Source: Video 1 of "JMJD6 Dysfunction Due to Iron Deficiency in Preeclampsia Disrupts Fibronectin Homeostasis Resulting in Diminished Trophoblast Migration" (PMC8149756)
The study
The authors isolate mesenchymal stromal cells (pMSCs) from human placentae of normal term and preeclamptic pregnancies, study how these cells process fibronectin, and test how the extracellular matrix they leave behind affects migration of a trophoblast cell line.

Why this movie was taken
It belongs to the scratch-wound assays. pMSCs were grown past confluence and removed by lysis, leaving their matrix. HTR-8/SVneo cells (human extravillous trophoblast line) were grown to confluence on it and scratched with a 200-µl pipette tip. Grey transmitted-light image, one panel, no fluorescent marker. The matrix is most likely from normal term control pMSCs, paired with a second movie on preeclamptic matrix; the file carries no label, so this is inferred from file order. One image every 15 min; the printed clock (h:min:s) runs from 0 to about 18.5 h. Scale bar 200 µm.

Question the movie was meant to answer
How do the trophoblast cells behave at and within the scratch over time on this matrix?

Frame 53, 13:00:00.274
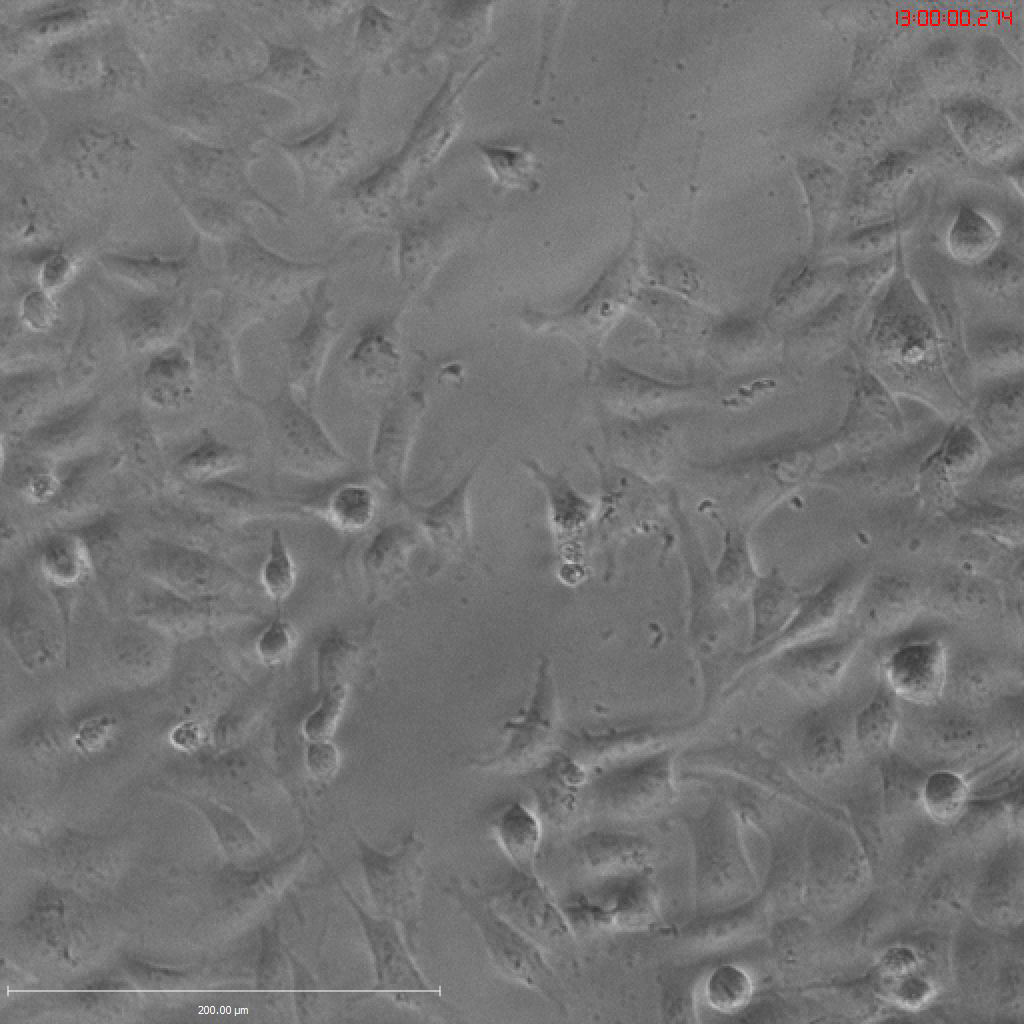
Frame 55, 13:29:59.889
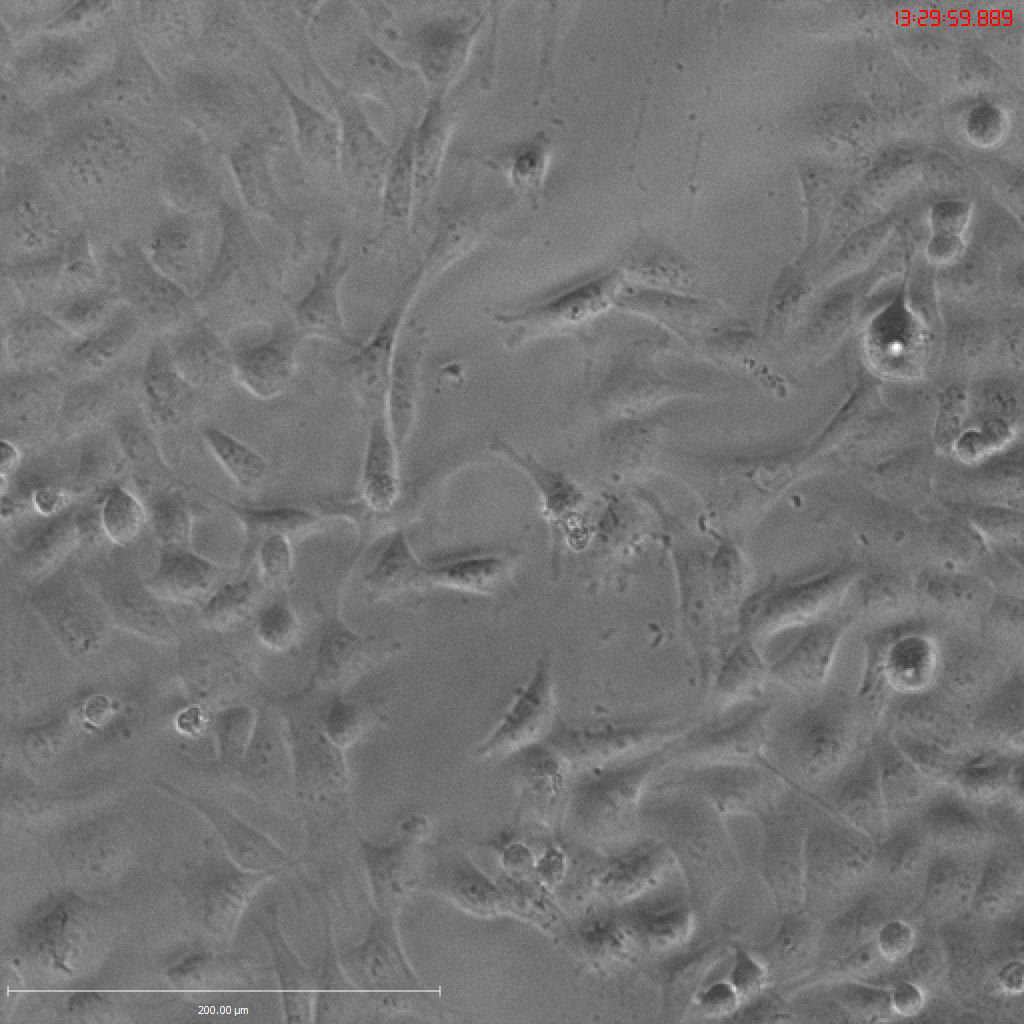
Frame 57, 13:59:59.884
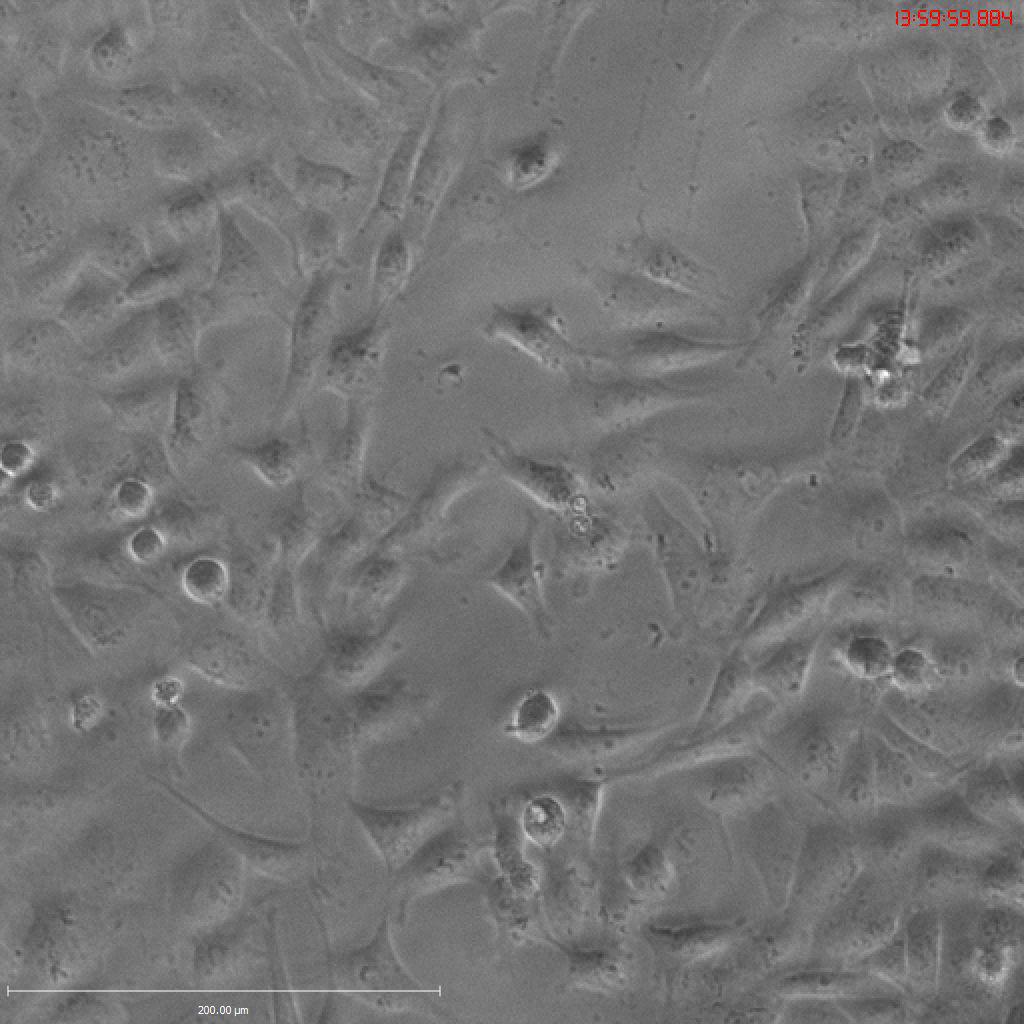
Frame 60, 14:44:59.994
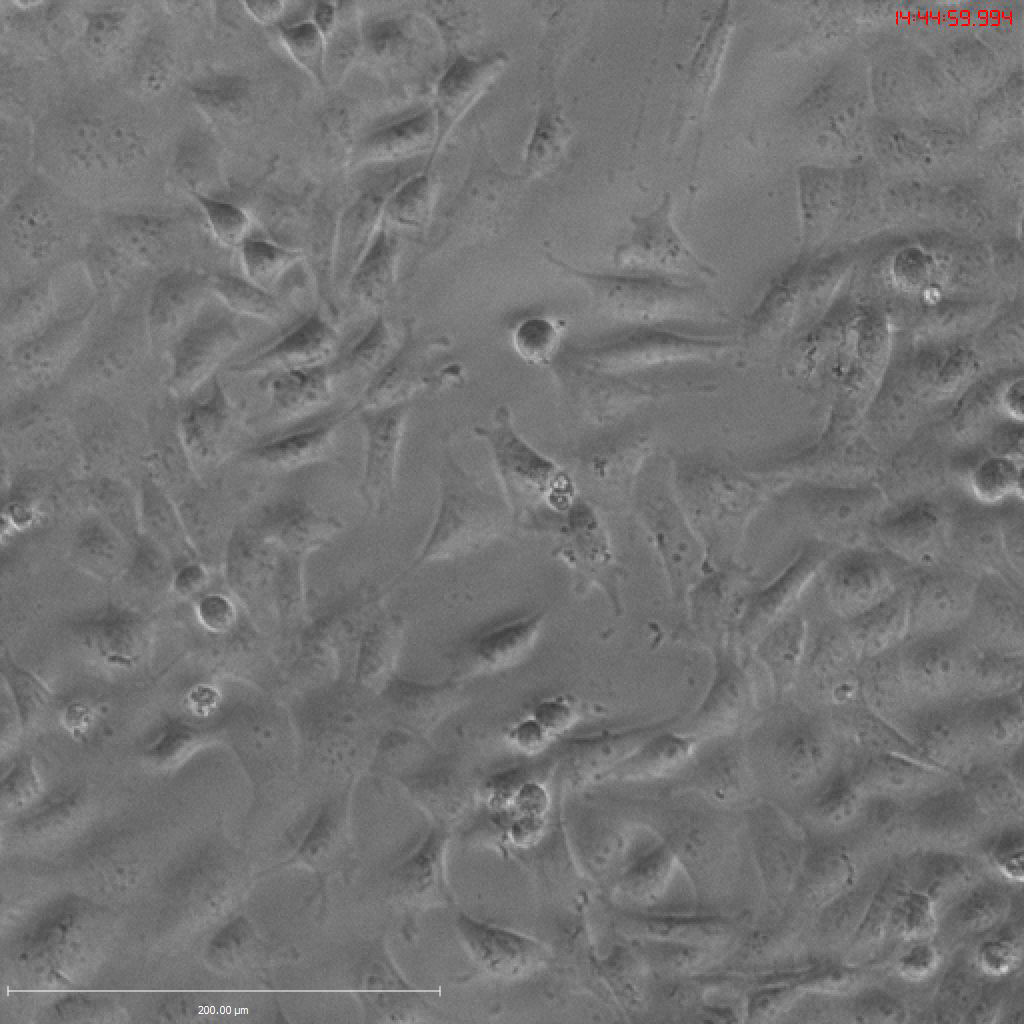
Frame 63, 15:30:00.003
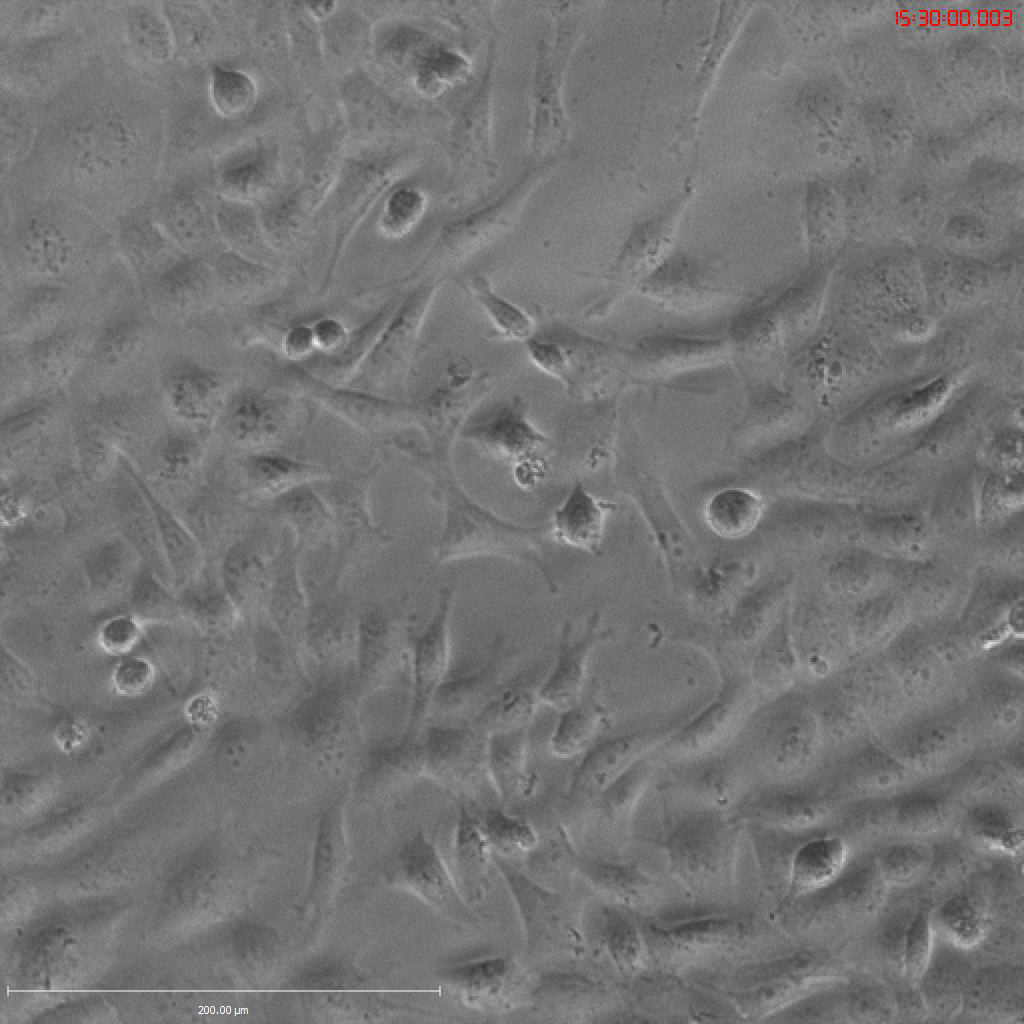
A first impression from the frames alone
An unusually large round cell breaks into many bodies, then the area returns to living cells. Seen: a large triangular cell contracts and becomes a round cell, bigger than most mitotic cells here, with a bright spot. By 14:00 it is many-lobed, at 14:15 several bodies cover a wide area, and by 14:45 to 15:30 much of it has flattened, with one round body nearby. Known: SV40-transformed lines often carry abnormal chromosome numbers, and polyploid cells are prone to multipolar division. Inference: the large size before rounding fits a polyploid cell dividing in more than two directions better than ordinary bipolar mitosis. Apoptosis of one daughter with survival of another remains possible.

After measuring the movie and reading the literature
A big, lumpy-looking cell division, probably not death
One large cell that already carried a round particle rounded up, broke into several lumps for about half an hour, and flattened again into living cells; it looks like a division with strong surface blebbing, and whether it split two ways or three cannot be settled from these images.

What cannot be tested comes first: there is no nuclear, spindle, membrane or death marker, and my attempt to count the final daughters failed. The cause and the number of poles therefore stay open.

The event itself is real, once. A broad granular cell behind the right-hand edge pulls in, is a clean sphere at 13:45, lobed at 14:00, several bodies at 14:15, and flat living cytoplasm by 15:00. It is the largest fully round cell measured in the movie, 29 px radius against a median of 23 px in 23 other measurements, about twice the volume if spherical. Frame differences are steady.

The bright spot is not made by the event. A round refractile body sits on or in this cell from about frame 31-32, some six hours earlier, and is on the upper descendant at the end. The 'round body' at 14:45 is this cargo plus a top daughter that flattens one frame later. I see no lasting condensed product, though extra bright bodies at frames 57-58 and stray dark bodies later mean small shed fragments are possible.

Lobing does not show more than two poles. Of 13 other round cells followed in this movie, 10 gave two balls; one of these, also large and bright-spotted, was lobed one frame before. Another lobed cell recovered without its count being resolved.

Some evidence favours three-way furrowing: three bodies at frame 58, a cleft in the lower body at frames 59-60, and a top ball of 0.66-0.69 of the mother's radius, near the 0.69 expected for three equal parts. Seven well-seated balls from clear two-way divisions gave 0.74-0.83, but two poor fits fell outside that range (0.62, 0.92). An unequal two-way split would give the same. After frame 61 a granular neighbour hides the lower boundary. Size is not DNA content, so polyploidy is untested.

Lumpy recovery recurs in at least 2 of 5 other movies; a possible three-body case in 1 of 5, also ambiguous. Sampling was targeted, so no rate follows.

The source paper uses the movies for migration only; Figure 7B matches this movie as term matrix and has no still in this interval. Supplementary Figures 4 and 5 do not describe it. Tripolar and incomplete multipolar divisions are already shown, with chromosome proof, in an SV40-immortalised line, and three-then-two fusion elsewhere.

Verdict: viable blebbing division, about 92%; two-way or three-way undecided; at most another example of a known kind.

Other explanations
1. Two-way division with blebs (about 46%). For: the large bright-spotted cell at (912,664) is lobed at frame 56 and two balls at frame 57; (204,910) looks like three or four pieces at frame 69 and is flat by frame 73, its daughter number not resolved. Against: lower cleft at frames 59-60 and the small top ball.
2. Three-way furrowing, perhaps with the lower pair rejoining to one binucleate cell (about 46%). Evidence above; rejoining is untested, since a lost cleft can also be lost contrast.
3. Polyploid or binucleate mother: a separate, untested claim. Size fits, but volume is not DNA content, and the 26-28 px cell divided in two.
4. Apoptosis of the cell or one daughter (about 6%). Against: no lasting condensed product; a fragmenting cell in Video_4 (186,274; frames 45-48) stays a granular heap in the frames shown. For: two bright bodies at frames 57-58 and stray dark bodies.
5. The carried body disturbed cleavage: untested, n = 1; inside or on top of the cell is not resolved.
6. Two overlapping cells (about 2%): a single clean ring at frame 56 argues against.

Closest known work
Nearest, opened in passages: PMC5355243, bronchial and SV40-immortalised MeT5A cells; live imaging of binucleated cells in tripolar mitosis giving three daughters, and 'incomplete multipolar mitoses' giving binucleate cells. Same: possible three-way break-up and possible rejoining in an SV40 line. Differs: asbestos treatment, chromosome FISH proof.
PMC4891019 (opened in passages): after chrysotile, RPE-1 and LC-HK2 multinucleated cells divide into 2-4, including three followed by fusion to two. Differs: fibres, chromatin marker in one line.
PMC6721694 (opened in passages): heat-induced polyploidy and multipolar division in MGC-803 and MCF-7; cites 52% of tetraploid RPE-1 cells dividing in two.
PMC13325660 (search opening only): viable spontaneous multipolar mitosis in cancer cells.
PMC9816111 (search opening only): cell-in-cell structures with cytokinesis abnormalities.
Left as new: at most one unmarked example in HTR-8/SVneo. Three searches found no live-imaging report in that line; they match titles and abstracts only.

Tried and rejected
Strict automatic ring detection left out the target itself; replaced by a relaxed fit on picked cells. One version returned no output. Granule clustering to count daughters failed because it mixes daughters, neighbour granules and the carried body. Rings of radius 32-36 px in Videos 3 and 4 were mostly false. Daughter/mother ratio worked on only 7 well-seated balls, so it is a weak test. Lobing alone as a sign of multipolarity was rejected: a lobed neighbour resolved to two balls.

